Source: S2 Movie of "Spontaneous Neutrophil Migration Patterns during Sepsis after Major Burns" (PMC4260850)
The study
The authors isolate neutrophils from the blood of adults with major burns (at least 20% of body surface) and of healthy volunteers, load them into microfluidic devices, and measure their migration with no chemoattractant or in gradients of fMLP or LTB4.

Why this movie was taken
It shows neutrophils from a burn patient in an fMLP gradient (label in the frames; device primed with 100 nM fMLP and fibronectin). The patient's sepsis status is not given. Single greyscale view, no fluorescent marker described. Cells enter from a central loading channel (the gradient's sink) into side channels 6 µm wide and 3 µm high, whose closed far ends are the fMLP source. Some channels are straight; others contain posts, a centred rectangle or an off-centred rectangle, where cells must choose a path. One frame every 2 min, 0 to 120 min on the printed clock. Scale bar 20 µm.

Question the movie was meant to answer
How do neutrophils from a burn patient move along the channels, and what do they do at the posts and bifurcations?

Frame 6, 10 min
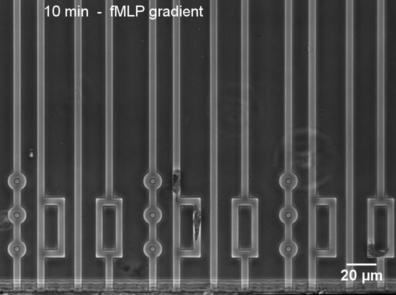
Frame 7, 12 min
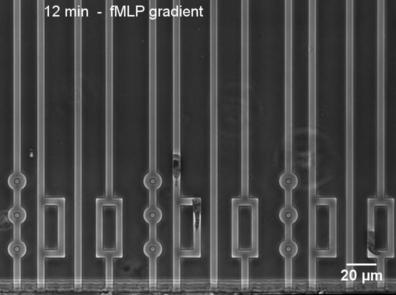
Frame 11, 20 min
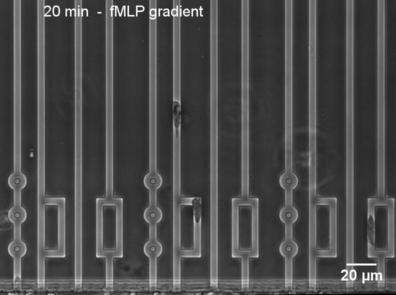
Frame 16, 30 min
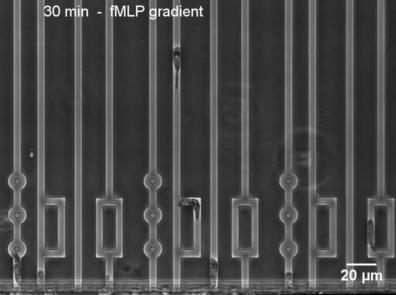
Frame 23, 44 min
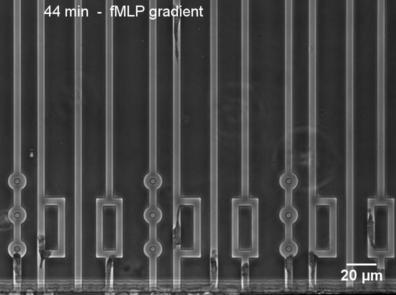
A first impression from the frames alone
After the lead cell, long-distance movement happens only inside loops and no neutrophil settles in a closed channel segment. Seen: the lead cell leaves its rectangle upward by 10 min. After that, the longest excursions (whole detours, centred-rectangle arms) all lie within closed loops. Cells reaching an exit, or walking a straight channel with no fork, fail to continue; at 64 min a front pokes only a few micrometres above the first off-centred rectangle and is lost. Cells can therefore move tens of micrometres but stop where the only path is a dead end. Inference: in a loop a plugging cell can let fluid circulate around it, whereas in a closed segment it must displace or leak fluid, so hydraulic load may outweigh a weak fMLP cue. A shallow or decayed gradient plus random walking is the main rival. The lead cell is a counterexample, and the number of cells is small.

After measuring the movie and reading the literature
Burn-patient neutrophils stall early; dead ends not implicated
In one field from one burn patient, 6 of 10 late-arriving neutrophils stopped within 36 µm of the channel mouth and 3 went further only inside rectangular loops, but the first cell climbed a closed channel and stayed there, and all 13 cells that reached a loop exit in the paper's two other movies went up the closed channel, so a closed end alone does not stop neutrophils.

What cannot be settled comes first: why these cells stop. That needs vented channels, a tracer, and more burn-patient fields, none of which is available.

Neutrophils from one burn patient were asked to crawl up narrow closed channels toward fMLP. The first reader saw that, after a leading cell, long journeys happened only inside the rectangular loops, and suggested that pushing fluid into a dead end stops the cells.

Part of this is seen. The movie is stable. Of ten late entries, six reach only 21-36 µm, in straight, post and rectangle channels alike; three go beyond 40 µm, all in loops, one round a whole detour to 65 µm. The 64 min poke above a rectangle is real, about 7 µm, and withdrawn. The depth contrast is three of six against none of four (p = 0.20).

The stronger wording fails. The lead cell climbs the closed segment and parks there for over an hour, and two cells hold station in closed straight channels.

The fluid idea predicts that cells leaving a loop should slow or turn back. The one lead cell does not slow: about 4.0 µm/min in the arm, 4.2 above. At loop exits, 9 of 9 healthy and 4 of 4 septic-patient cells finally go up, the septic ones without attractant. So a closed end alone does not stop neutrophils. Measurements on the other side: here only one of three cells went up (p about 0.025 by cell, about 0.20 by event); one healthy cell left its loop at only about 4 µm/min and another paused; four turn-backs preceded success elsewhere; and several septic-patient cells slow and park in closed segments. A special sensitivity of weak patient cells is therefore not excluded, but rests on two cells.

The simplest account, inferred, is poor chemotaxis and persistence, with loops lying just where wanderers roam. The source paper reports the behaviour: patient cells get stuck on posts, exit, or loop inside the rectangle, with mean migration length 29 µm against 426 µm in healthy donors. None of its four figures plots loops against closed segments. Burn neutrophils were earlier reported at about half healthy speed, and hydraulic effects at forks are known in chemotaxing neutrophils. What is left as new is a small tally, not a mechanism.

Conclusion: a partly true description of already reported behaviour, with an unsupported cause.

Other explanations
1. Hydraulic load of the dead end outweighs weak fMLP (first reader). About 6%.
For: loop-biased reach and 1 of 3 exits here. Some cells elsewhere hesitate at or above exits: S1 x=248 took about 12 min at about 4 µm/min leaving its loop, S1 x=179 paused there for about 6 min, S1 x=385 and x=42 and S3 x=111 turned back 4 times in all before going up, and several S3 cells slow, back up and park in closed segments. Neutrophils can displace fluid in 5 x 5 µm channels.
Against: all 13 of those exiting cells finally climbed, some at 13-28 µm/min; S3 has no attractant to pull them; the one lead cell did not slow. Healthy and septic cells may push harder, so weak cells are not excluded.

2. Flattened gradient or weak sensing plus random walking, as the main cause. About 9%. For: the lead cell reverses near 40-44 min and then hovers. Against: stated gradient life is at least 3 h; a healthy cell still runs up at 114-118 min in S1, in another device. No tracer.

3. A cell ahead blocks or depletes the gradient (second x=176 cell turns down with the lead above). About 20% for that one cell. Against as a general cause: x=40 turned back with no cell visible above; an S3 follower went up behind a leader.

4. Artefact or drift: under 2%.

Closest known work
Nearest: PMC4260850 (source, opened). Same movie; it already reports looping in rectangles, stalling, reversal and short travel. Left as new: only the tally by loop or closed segment and the exit counts, which do not support the proposed cause.

- PMC7220926 (opened at keyword passages): chemotaxing neutrophils displace fluid in small channels and bias followers to the other branch through hydraulic resistance and gradient change. Not burn cells; not looping against dead-end climbing.
- PMC2912851 (opened at keyword passages): burn neutrophils 9 ± 6 against 18 ± 5 µm/min in channels towards fMLP. Same slowness; no loops in the passages read.
- PMC5789854 (opened at keyword passages): neutrophils in mazes, directional towards fMLF; no burn phenotype in the passages read.
- Prentice-Mott 2013 on asymmetric hydraulic environments: seen only in a reference list, not opened.
- PMC10150694, PMC11495937: abstracts only.

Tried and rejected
- Median-background kymographs left ghosts where cells sat for most of the movie, so fronts were remeasured against early cell-free frames, and the lead cell against a row-uniform channel profile. The lead front is at the crop limit from 34 to 44 min; the speed fit stops at 34 min.
- The detector finds the visible lead cell and the x=40 detour and nothing in empty channel x=152.
- Depth in loop against other channels: p = 0.20, not used as a difference.
- The exit count was by eye on 2 min strips; cell identity in S1 x=385 and x=111 is inferred between frames. Its test came out in favour of a real difference for this patient (p about 0.025 by cell) but not by event (about 0.20); cells in one channel are not independent.
- A check speeds come from segment centres chosen from a check, mix straight, post and rectangle channels and omit some cells (two in S3 x=13, several in S1 x=111). Slow climbs are included: S1 x=248 7.2, S3 x=359 7.0 and S3 x=420 4.4 µm/min, the last no faster than the lead cell.
- The late-frame montage in a check was too small to use.

